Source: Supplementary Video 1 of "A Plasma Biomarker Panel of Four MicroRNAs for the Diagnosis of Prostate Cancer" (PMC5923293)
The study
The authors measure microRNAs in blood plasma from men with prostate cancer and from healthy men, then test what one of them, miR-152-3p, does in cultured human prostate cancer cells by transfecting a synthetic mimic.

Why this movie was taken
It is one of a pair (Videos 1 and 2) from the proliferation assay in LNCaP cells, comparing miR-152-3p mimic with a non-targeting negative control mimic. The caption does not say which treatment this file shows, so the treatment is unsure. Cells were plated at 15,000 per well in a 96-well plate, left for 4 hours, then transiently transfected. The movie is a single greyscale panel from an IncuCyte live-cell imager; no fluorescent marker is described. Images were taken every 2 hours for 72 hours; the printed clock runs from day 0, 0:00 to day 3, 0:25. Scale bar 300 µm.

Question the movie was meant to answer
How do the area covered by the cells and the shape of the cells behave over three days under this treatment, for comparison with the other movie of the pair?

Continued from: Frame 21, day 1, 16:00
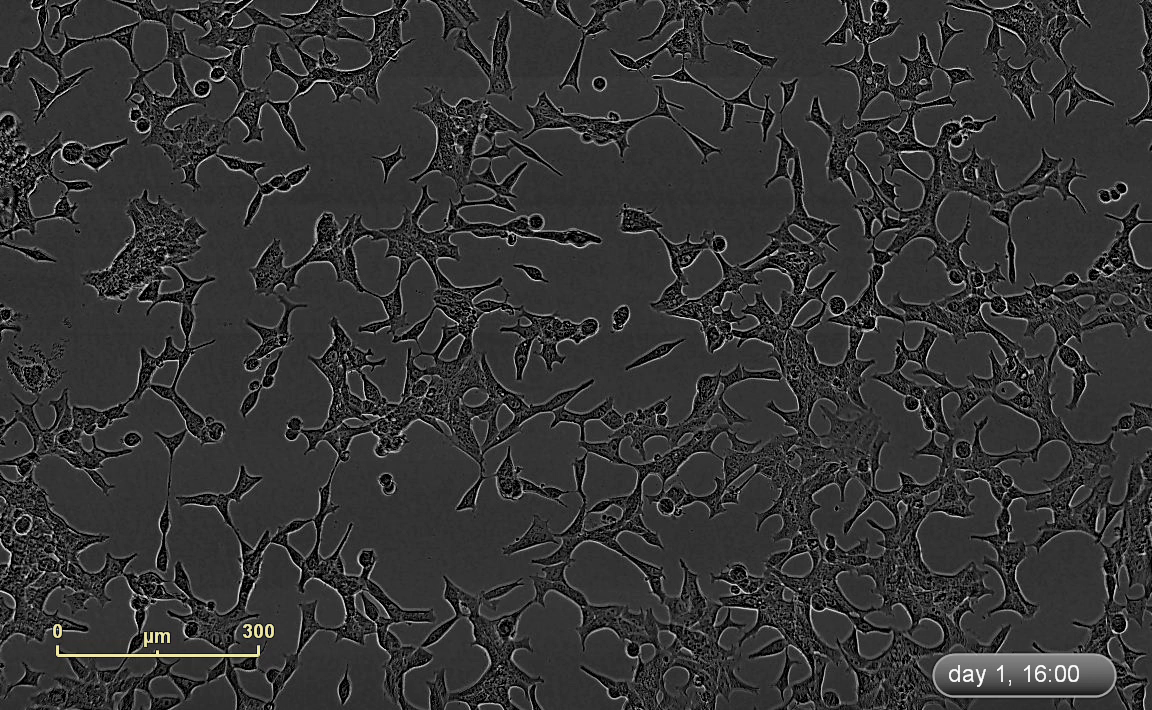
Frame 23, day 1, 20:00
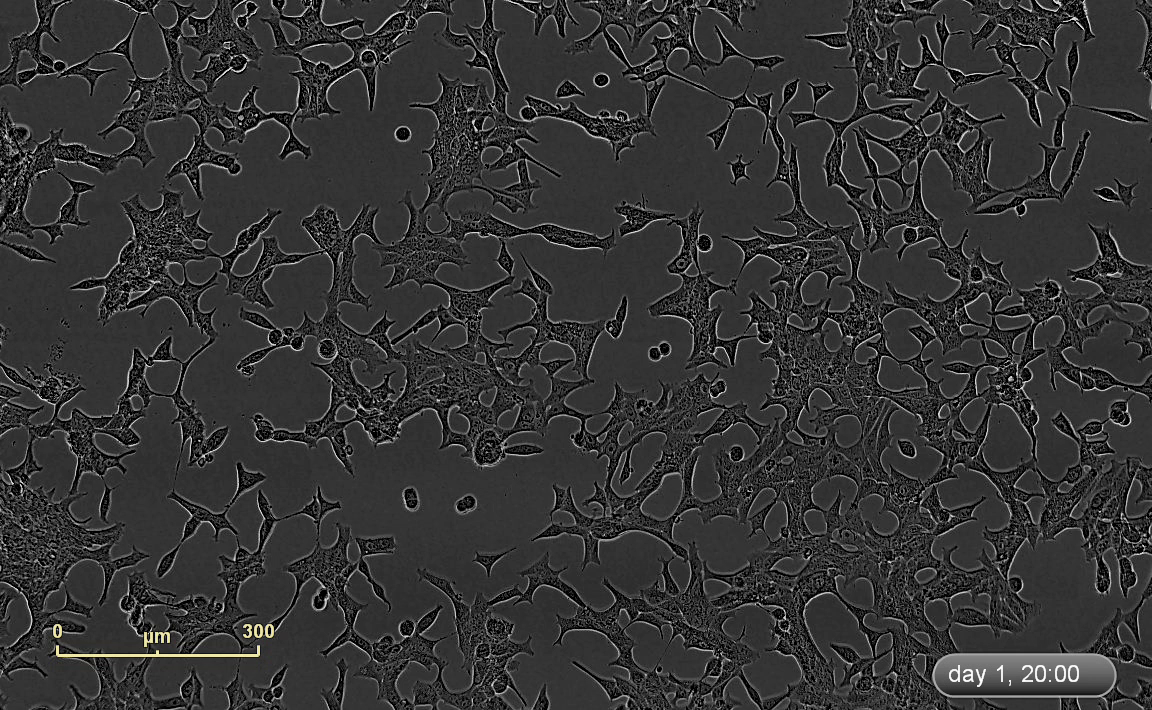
The cells are adding probable divisions to their remodelling, while the network at lower right knits into a sheet. In mid-field, a lone spindle keeps its place through 18:00, then gives way by 20:00 to two equal, touching spheres: mitotic rounding and cytokinesis fit well, although the cleavage fell between images. Below the central island, two round doublets now lie where there was one; the new one occupies the spot where a small triangular cell lay flat at 18:00, so it is another good candidate. Near the upper-middle island, an isolated star-shaped cell narrows, then becomes a sphere, possibly entering mitosis. At the upper right, a round group re-spreads into two small, pointed cells. Two flat, linked cells lay there at 14:00, so these are probably the same neighbours recoiling and recovering, rather than sisters or late attachers.

At lower right, the cells close around rounded openings, and some fan out with fine parallel ridges, possibly actin bundles under tension. A bright, granular cluster there may contain dying cells. That region rises from about 60% to 69% covered since 16:00, the whole field from 49% to 55%, probably through division as well as spreading.

The paired well, similarly covered at the start, is already near 79%. These cells are therefore the slower growers of the pair, as miR-152-3p would predict from its effect on LNCaP viability (PMC5870254), though the label is not given.

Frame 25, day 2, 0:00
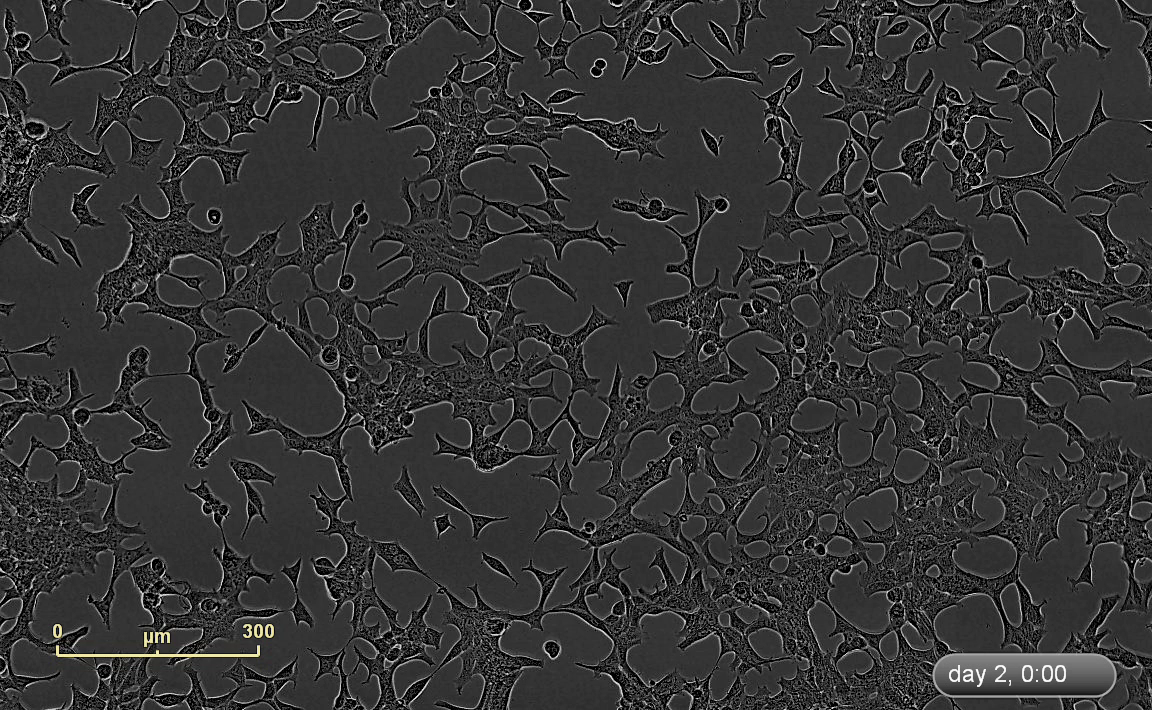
The cells are completing divisions and re-spreading, so sister cells are now probably adding to covered area. Below the central island, the newer doublet flattens by 22:00 into two linked angular cells, which draw apart on a thin join by 0:00. It took the place of one flat cell, so this is the clearest sister pair so far. The older doublet flattens into what looks like one elongated body; where a small star-shaped cell that appears between them came from is unclear.

Beyond the upper-middle island, a different lone sphere from the one I noted there, round since 16:00, stays single through 22:00, then gives way to two equal, touching spheres. It probably divided, but after at least six hours rounded, much longer than mitosis usually takes in cultured cells; lost anchorage before mitosis, or a mitotic delay, could explain that. The mid-field pair I read as sisters remains round at 22:00 but is gone by 0:00; with no clear daughters there, its fate is open.

At lower right, the sheet spreads into the bare area beside it, and its remaining openings have smooth, curved edges, as expected for cells sharing tension. The bright granular cluster I suspected of dying is no longer distinct, so death is unproven.

Contraction persists: at upper right, an island's spread cells become a bead-like row of round bodies, probably through lost anchorage, some perhaps mitotic.

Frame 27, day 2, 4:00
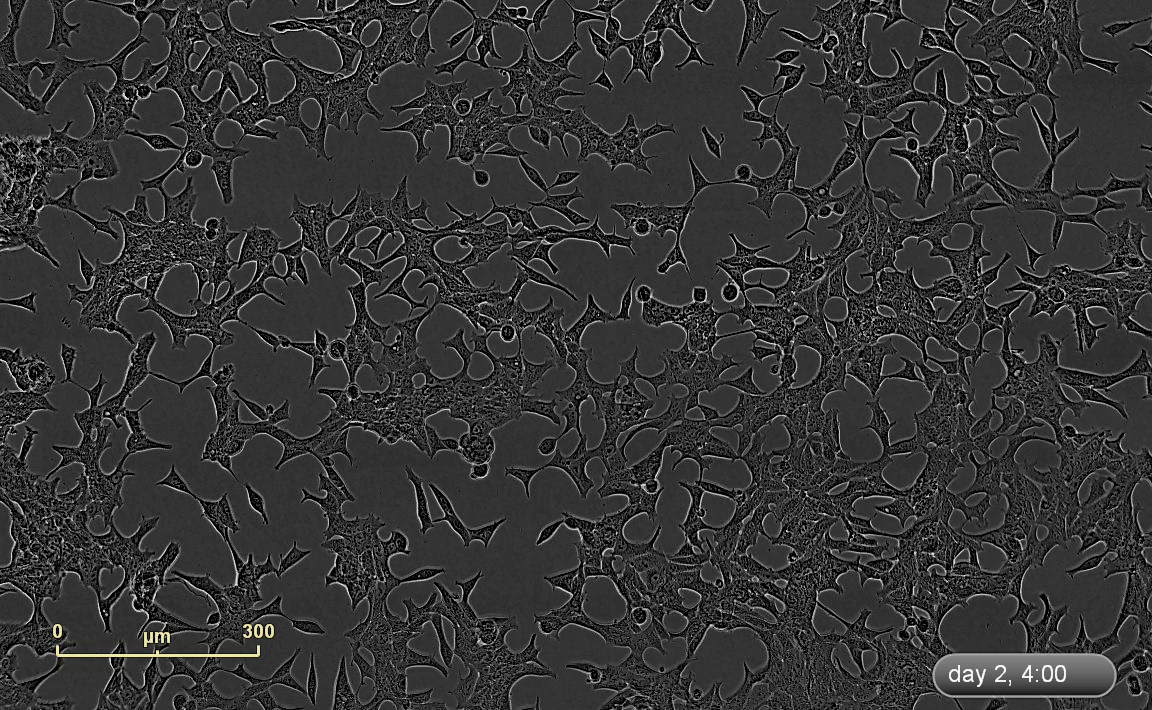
The cells are recovering from rounding and rejoining the network. In the open area at lower left, the round cells tethered to the island below have flattened by 2:01 and form a chain of angular cells by 4:00. Beside it, an angular cell gives way by 2:01 to a large sphere, while its spindle neighbour stays flat; by 4:00 the sphere is gone and the adjoining strand ends in a broad granular body with the spindle on a fine tether. Mitotic rounding and re-spreading fit, but no sisters are distinct. The lone pair beyond the upper-middle island stays round at 2:01, then gives way to a small pointed cell tethered to a neighbour, which supports that division although both daughters cannot be assigned.

The bead-like row at upper right has mostly re-spread, so its rounding was largely reversible. Under the central island, by contrast, a compact granular clump that has stood there since day 1 stays rounded, loses the arm that joined it to cells on one side and carries a sphere at its tip, so contraction still outweighs spreading in that group. New spheres along the upper edge of the lower-right sheet may be mitotic. This sheet is closing more gaps, probably through both spreading and division, and is now about 77% covered.

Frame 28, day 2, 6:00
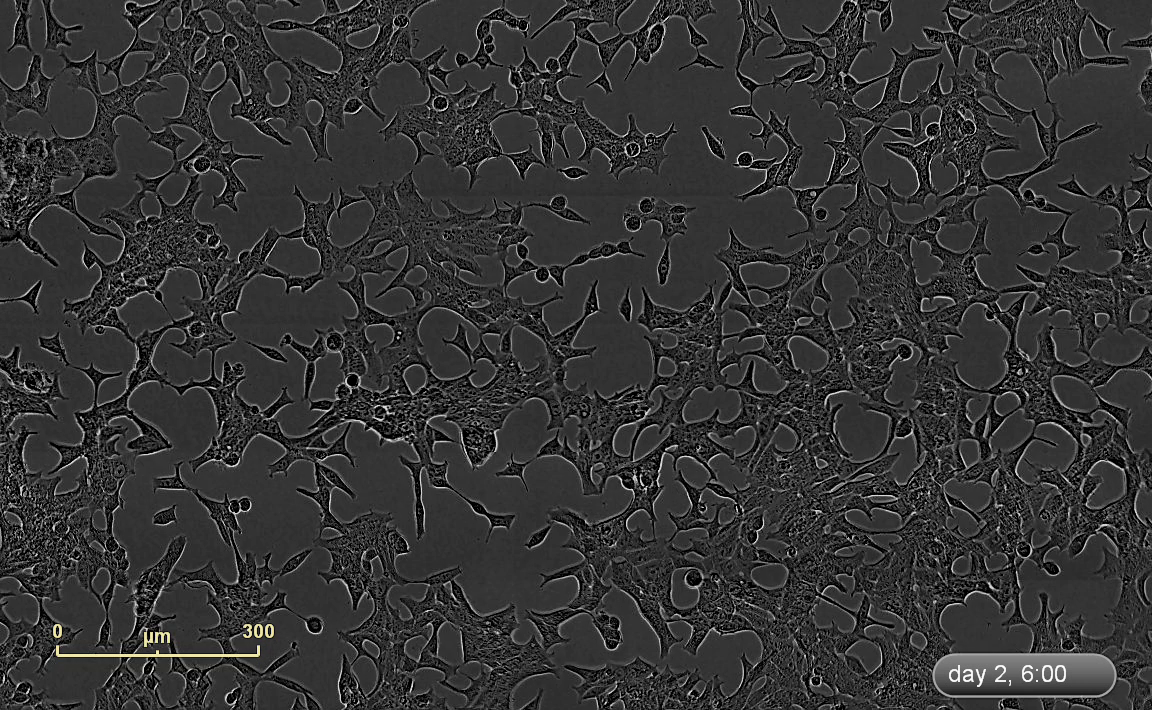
The cells are coming out of rounding at one margin while probably dividing elsewhere. The three spheres along the upper edge of the lower-right sheet, which I called possible mitoses, have given way to pointed, flattened cells, with a spindle standing just off the edge. Mitotic exit or renewed adhesion would explain this, but no sister pair is clear. In the open area at lower left, a lone spindle is replaced by two equal, touching spheres beside the neighbouring strand, a good candidate division.

The sheet remodels rather than simply closing: one opening narrows as cells spread into it, another becomes rounder, and to their right smaller openings give way to a larger one. Spreading and junctional tension probably compete there.

Above the central island, cells broaden into a ridged fan, while the strand leading toward mid-field breaks and leaves a detached spindle chain. Under that island, the granular clump loses its round outline and the sphere at its tip and draws out into a wedge, but it stays thick, so it has only begun to spread. Covered area barely changes over these two hours.

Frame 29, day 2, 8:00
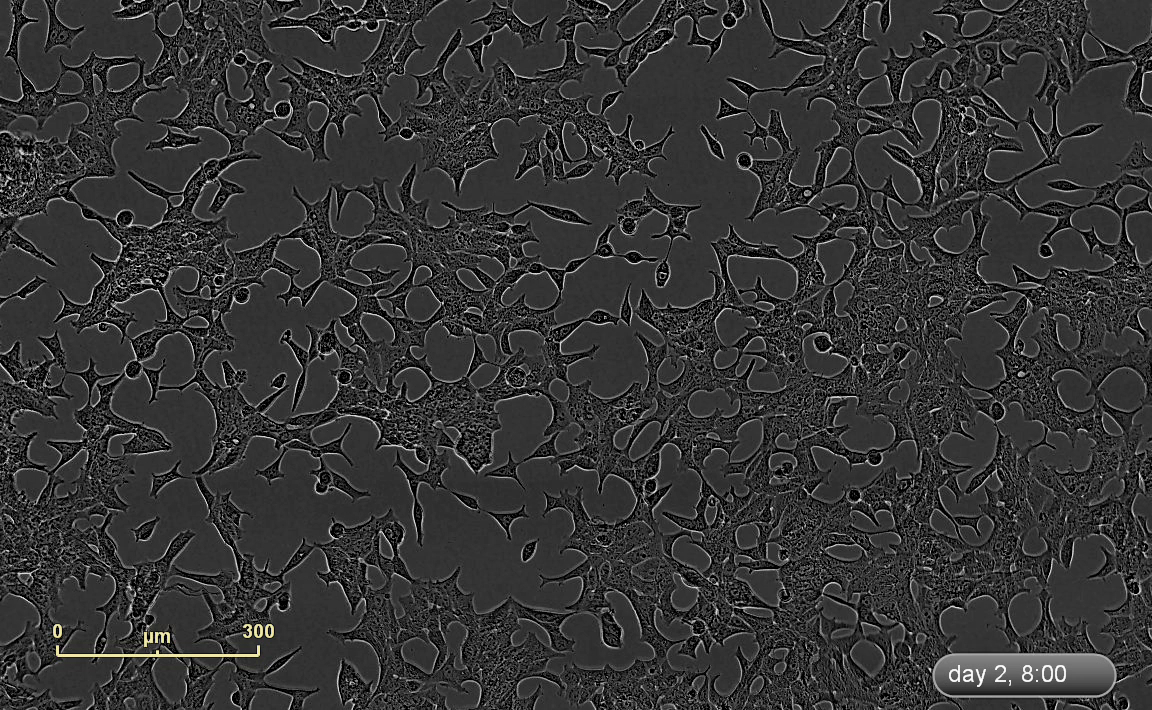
The lower-right sheet is reworking its gaps faster than it fills them. Cells push into the opening that had become round, leaving its edge scalloped, but the elongated cells below separate and expose new bare plastic. Protrusion probably wins at one margin while an overstretched junction or anchor fails at the other. At the sheet's upper left, a star-shaped cell swings into a bridge to the formerly lone spindle and encloses the space beneath it.

Rounding and re-spreading run alongside. A sphere inside one lower opening gives way to an elongated cell along its margin, while another sphere appears in an opening that was empty, possibly a cell entering mitosis. At lower left, the paired spheres give way to angular cells against the strand, which supports my candidate division without proving it. In mid-field, a spindle shortens into an oval on a fine tether, through lost anchorage or early mitotic rounding.

For all this local turnover, covered area still edges up, to about 65% of the field and 80% at lower right, so protrusion keeps a slight advantage over contraction.

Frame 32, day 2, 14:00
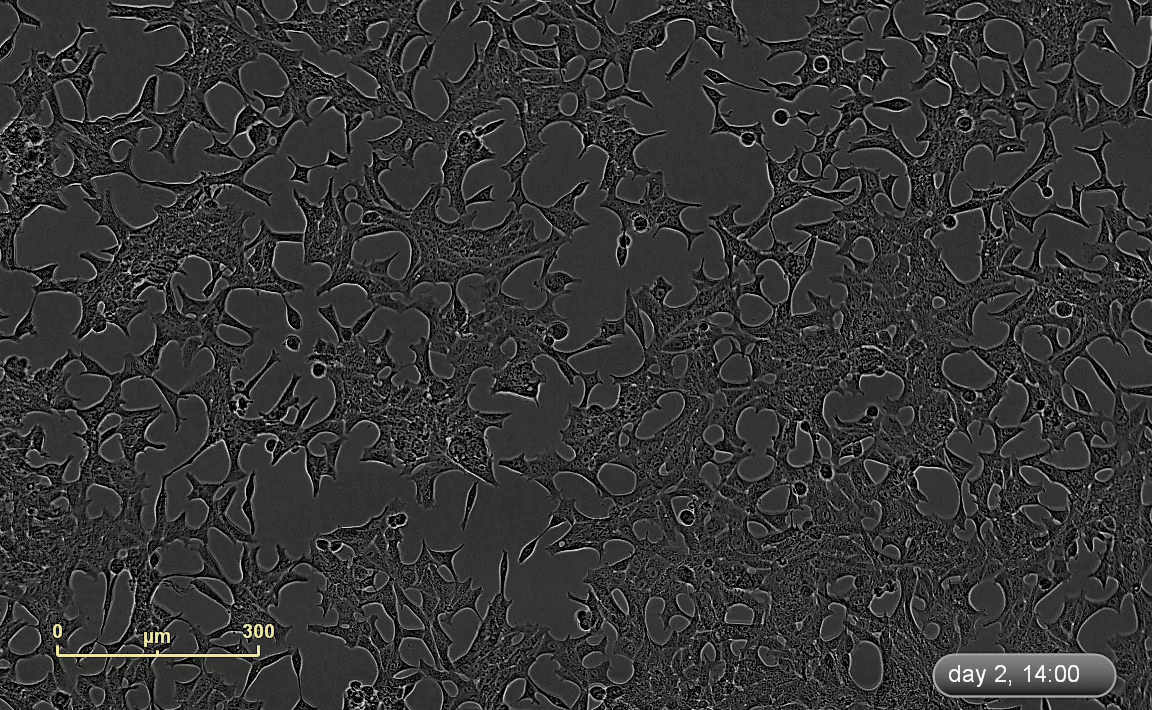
The lower-right cells are now gaining ground overall, with local setbacks. Along the large lobed opening, they push several finger-like protrusions into bare plastic by 10:00, then broaden until the space has shrunk by 14:00, as expected from actin-driven spreading. Spreading there is progressive, but to the left cells nearly fill an opening by 12:00, only for a wider gap to reappear at 14:00, so tension probably still breaks new contacts.

Rounding feeds the infill. The sphere I suspected of mitosis in a small opening is gone by 10:00, and that opening later closes. Another large sphere stands in a gap at 12:00; by 14:00 flattened cells divide that space into smaller ones. Mitosis with re-spreading fits both, but no daughters are resolved. At lower left, round groups of two or three bodies appear at two places on one island's upper edge, further candidate divisions or recoiled cells. In mid-field, the oval becomes a sphere by 10:00 and stays round at 12:00; at 14:00 an angular cell stands in its place on the sheet's edge, so it has probably re-spread.

Not all rounding is brief. A sphere on the mid-field island, and another on the strand beyond the open gap, have been round in every image since 4:00. Ten hours is too long for normal mitosis; stalled mitosis, lost anchorage or failing health could explain them.

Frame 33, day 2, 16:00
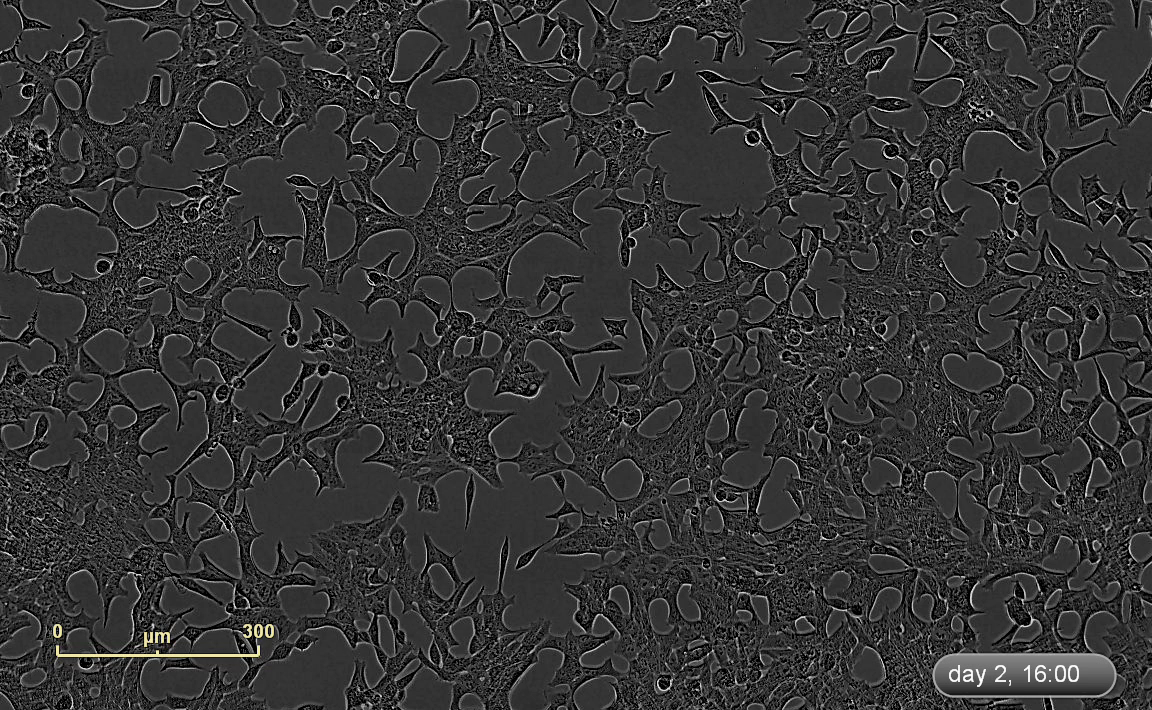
The lower-right sheet is trading filled gaps for new ones, with only a small net gain over these two hours. On its right side, flattened cells have grown across the large lobed opening and split it into smaller ones. The sphere at that margin is gone and may have contributed by re-spreading. A sphere in a small opening nearby also vanishes as that space largely fills. Farther inside, a modest gap becomes a long, wide one, probably because contacts or anchors gave way under tension.

The strand bridging the central cells to the sheet has broken, leaving a forked cell with a free arm and an isolated star-shaped cell. They remain spread, so junction failure seems likelier than general detachment.

At lower left, both round groups on the island's edge are gone: one gives way to a plump body at the island's tip, the other to flattened cells along the margin, consistent with re-spreading after division or recoil. At upper right, a new equal, touching pair is another candidate division, while a nearby bright granular cluster could be dying or blebbing cells.

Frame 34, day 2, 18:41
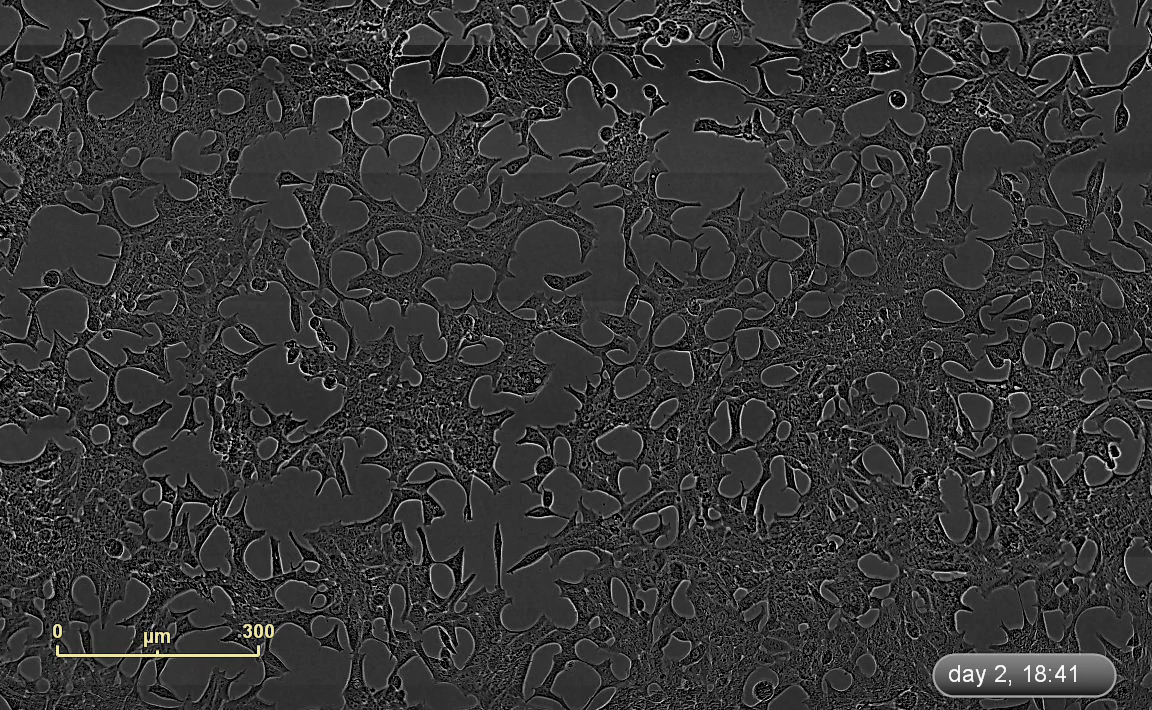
The cells are repairing some broken links while others fail, so this network is continually remade. Beside the central opening, the forked cell's free arm now meets the right-hand sheet, and the star-shaped cell that was left isolated has stretched into the same join. Above it, a short strand that carried a sphere has become a continuous thin file reaching the cells below. Protrusions probably found new anchors and new neighbours within about two and a half hours, so the break I described was reversible.

Elsewhere attachment loses: spindle cells that spanned a gap left of centre are gone, leaving wider bare plastic with a sphere at its edge, and small spaces at the sheet's lower right merge into larger ones.

New spheres beside the upper-middle island and in a lower-middle opening may be mitotic, although lost anchorage could also round them. The equal pair at upper right is no longer distinct, so that division stays unproven. Repair outweighs failure slightly, and covered area reaches about 74% of the field.

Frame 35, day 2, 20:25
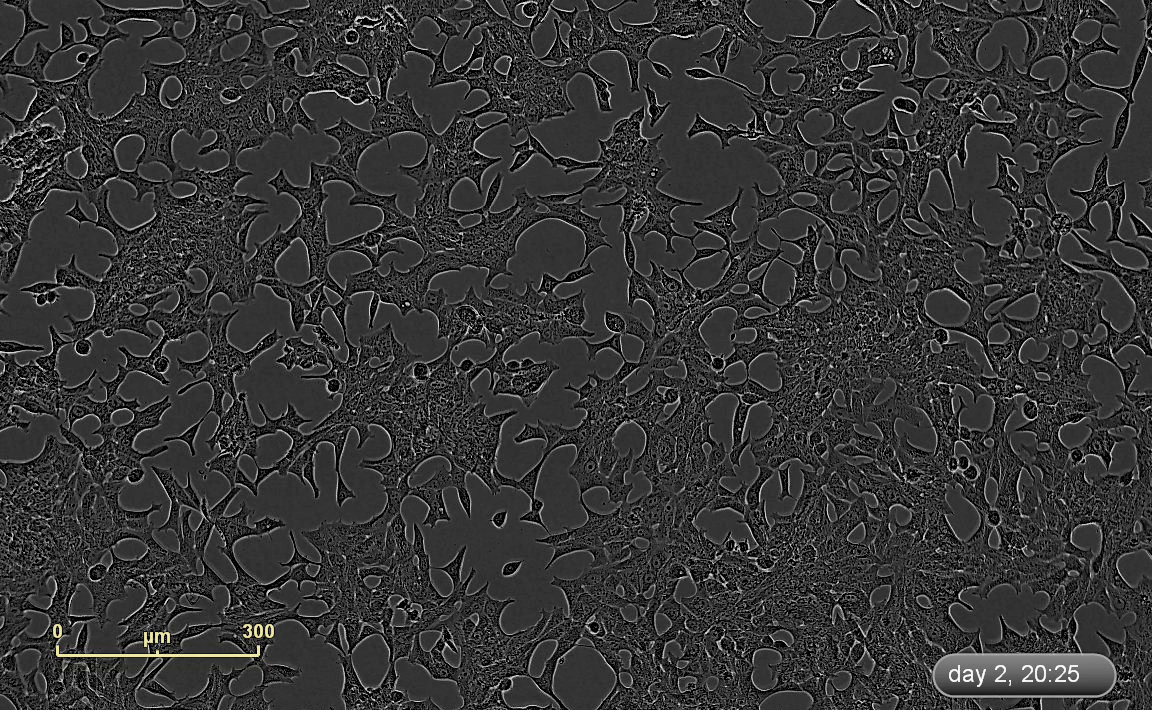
Several cells are leaving the rounded state as others enter it, so attachment is turning over faster than coverage grows. The spheres beside the upper-middle island have given way to elongated, pointed cells, and the island has flattened into a broader fan. That fits re-spreading after mitosis or lost anchorage; no sister pair is resolved. In the dense sheet left of centre, a large sphere now stands among cells that were flat at 18:41, and on the right a cluster of touching round bodies appears. Mitotic rounding and a recent division are the likeliest readings, but both are unproven.

Around the central opening, the spindle that lay in open plastic now meets a star-shaped cell on the lower margin, so protrusion is partly closing off that space. Just below, a tethered cell has become a plump oval. In the lower-middle opening, the long spindle is gone and two compact, isolated cells remain, probably including one that lost its anchors and shortened. Covered area is about 76% of the field.

